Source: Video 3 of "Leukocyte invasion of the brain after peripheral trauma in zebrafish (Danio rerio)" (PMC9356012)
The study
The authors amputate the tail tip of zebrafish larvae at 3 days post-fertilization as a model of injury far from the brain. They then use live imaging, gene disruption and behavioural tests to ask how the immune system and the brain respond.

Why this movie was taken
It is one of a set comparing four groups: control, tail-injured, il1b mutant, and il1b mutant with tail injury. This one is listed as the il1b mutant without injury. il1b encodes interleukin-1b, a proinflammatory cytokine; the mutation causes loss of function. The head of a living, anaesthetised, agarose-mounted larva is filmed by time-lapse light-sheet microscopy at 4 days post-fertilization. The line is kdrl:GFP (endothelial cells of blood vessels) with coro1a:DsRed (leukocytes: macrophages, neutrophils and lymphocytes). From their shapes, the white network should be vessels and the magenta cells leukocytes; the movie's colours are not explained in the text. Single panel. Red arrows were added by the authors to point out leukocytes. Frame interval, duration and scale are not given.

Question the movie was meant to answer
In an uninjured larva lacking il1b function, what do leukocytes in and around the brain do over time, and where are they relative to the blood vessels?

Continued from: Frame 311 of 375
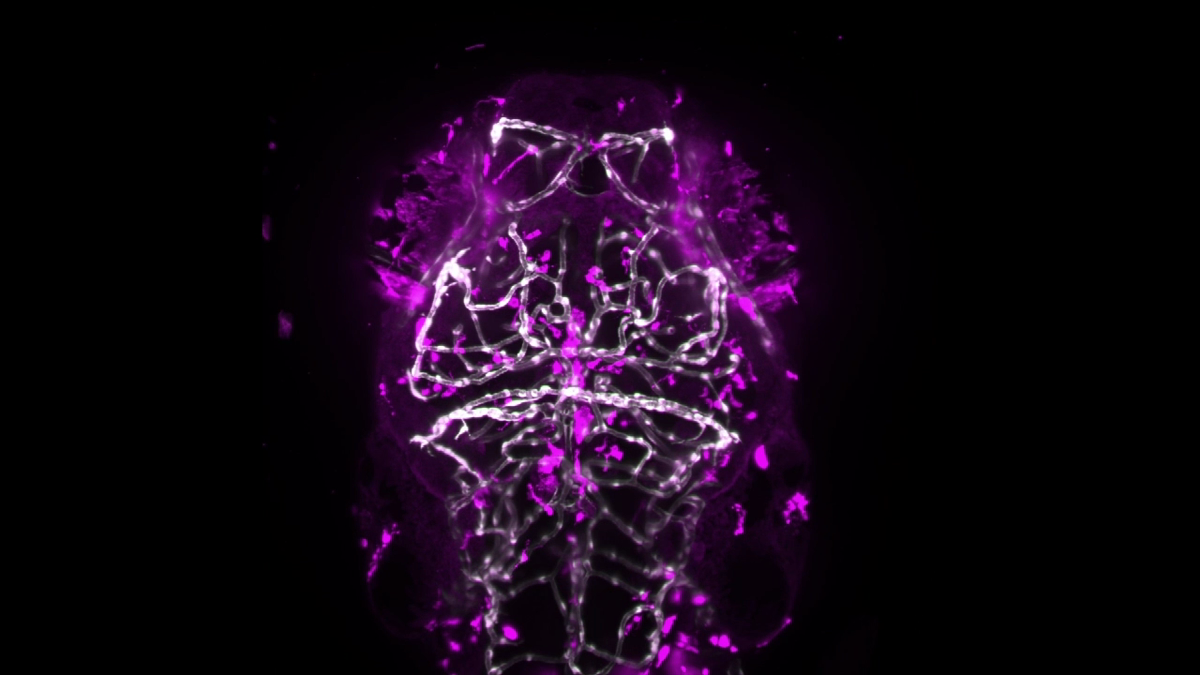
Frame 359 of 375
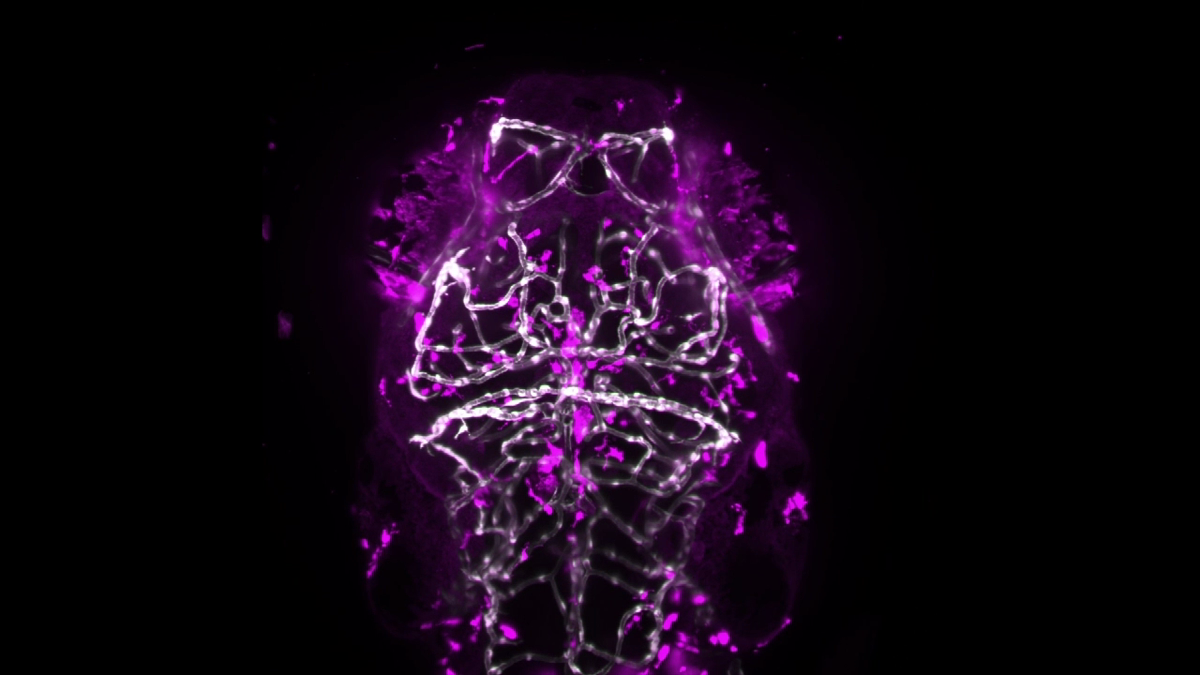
The leukocyte along the vessel behind the eye sustains its rearward crawl. Over several small steps separated by holds, its whole body moves about one cell length away from the eye, while the vessel stays fixed. It remains elongated along the vessel, so the endothelium or its matrix is probably guiding it. Having earlier moved the opposite way along the same route, it is unlikely to be simply carried by steady flow; adherent, actin-driven crawling fits better. The cell overlaps the vessel's full width, but whether it is inside the lumen remains unresolved.

Beside the opposite eye, the creeping leukocyte also covers about a cell length, reaching the tail of a branched leukocyte ahead of the eye, so their outlines meet; contact is plausible but not resolved in depth. On that side, the leukocyte outside the lateral tectal vessel gathers toward its front and draws up its rear.

The previously arrowed leukocyte becomes slightly longer and narrower beside the end of the transverse vein without leaving. The forebrain cell keeps its long process, and the main tectal and midline groups and endothelial network hold. Without il1b, cells outside the brain tissue can migrate, yet no recruitment into the brain is visible; the effect of the mutation still requires the control.

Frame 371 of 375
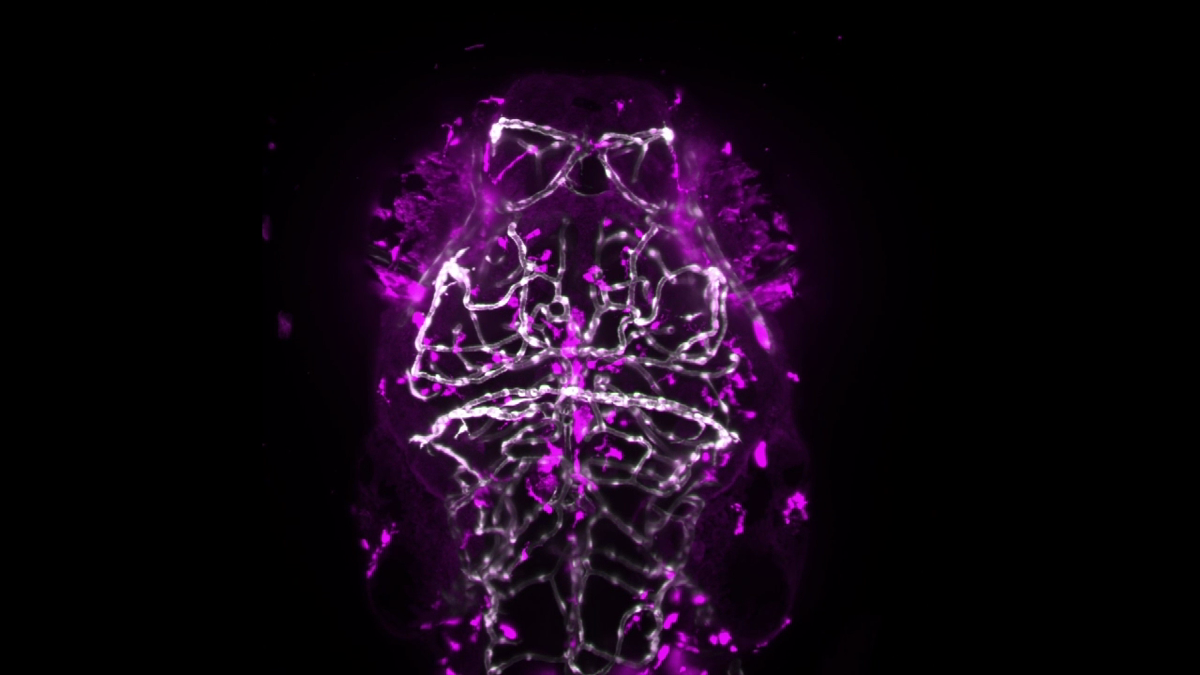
The leukocyte along the vessel behind the eye continues its rearward crawl, but only by a fraction of its length. Its trailing end draws up behind it and its front tapers along the vessel, as expected of an adherent cell protruding ahead and contracting behind. The vessel itself barely shifts, and which side of the endothelium the cell occupies is still unresolved.

Beside the opposite lateral tectal vessel, the leukocyte on the outer face shortens into a compact body toward its front and begins to pull away from the wall; the smaller signal at the vessel's inner corner was already separate. Beside the opposite eye, the migrating leukocyte moves past the tail of the branched cell ahead of it, now lying alongside. The long process of the hindbrain leukocyte bends and thins beside the granular signal without letting go of its place.

The previously arrowed cell stays a narrow, slightly curved rod beside the transverse vein, and the forebrain cell keeps its long process. Near its end, the movie shows local crawling and shape change without il1b, but no visible accumulation in the brain. Whether that motility is reduced cannot be judged from this larva alone.

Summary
In this il1b mutant without a wound, coro1a-positive leukocytes occupy the brain, its midline and the surrounding tissue, amid a stable kdrl:GFP vessel network. The movie is 30 time points, each held for 12 or 13 frames, so the regular pauses are not pauses in cell behaviour; real times are unknown. Most tectal and midline cells, probably including microglia, keep their places from frame 1 to 371 while remodelling their processes.

The arrowed cell beside the transverse vein lengthens by frame 52, tapers by 89, rounds up by 150-177 and re-lengthens slightly at the end, anchored throughout; the extra bodies against it at frames 202-213 and 227-251 were probably passing leukocytes. A branched forebrain cell extends and retracts a forward fork (about frames 77-302) while its rear process grows by more than a third. Brief leukocyte signals visit a tectal capillary (until frame 26), a tectal loop (52-63) and the hindbrain (89-101, 202-226), most probably blood-borne cells.

Three cells outside the brain tissue clearly migrate. One near the opposite eye goes furthest, several cell lengths. One along the vessel behind the eye creeps back a little, advances about one and a half lengths (frames 114-227), then returns about two lengths by 371. One near the eye on the arrowed side moves over a length between frames 127 and 177.

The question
Partly answered. Without functional il1b or injury, leukocytes populate the brain and its surroundings, mostly stay in place, and extend and retract processes; a few crawl, and others pass through vessels. Many lie beside or overlap vessels, and others lie between vessels or outside the brain. Leukocytes do not gather in the brain: outside the brief visits, the number of separate signals over the brain stays near 60 and their area falls slightly, in part perhaps from fading of the reporter.

In the companion movies, measured the same way, leukocyte signal over the midbrain and hindbrain changes about as little per time point in the uninjured control and the injured mutant as here, and several-fold more in the injured control. That fits a need for il1b in the response to injury and little need for it at rest. It rests on one larva per group, with time intervals not stated, so it is only suggestive.

The apparent projection cannot separate luminal from perivascular cells, the reporter does not identify cell types, and speeds cannot be given. No vessel crossing was resolved.

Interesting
First, the leukocyte behind the eye reverses direction along one vessel (forward to about frame 227, rearward from 264). This could be adherent patrolling, in the lumen or outside it. Confidence is high for the reversal, low for the side. Optical sections with a luminal dye, plus blood-flow imaging, would test this.

Second, some brain leukocytes look phagocytic. One near the tectal midline carries a small ring at the tip of a process (frames 102-163), another becomes crescent-shaped around a dark space from about frame 152, and a hindbrain cell extends a long process beside a granular rounded signal that is present from the start (clear from about 239). Microglia that have just colonised the tectum are highly phagocytic (PMC6451432), but looped processes or cells wrapped around a vessel tip could look similar, so confidence is low. Macrophage, apoptotic-cell and lysosomal markers would help.

Third, on the side away from the arrow, a leukocyte appears on the outer face of the lateral tectal vessel from about frame 252 as signal at its inner corner shrinks. A cell leaving the tectum around or under the vessel, or two independent cells, would both fit. Three-dimensional tracking, in mutants and wild-type siblings, would decide.

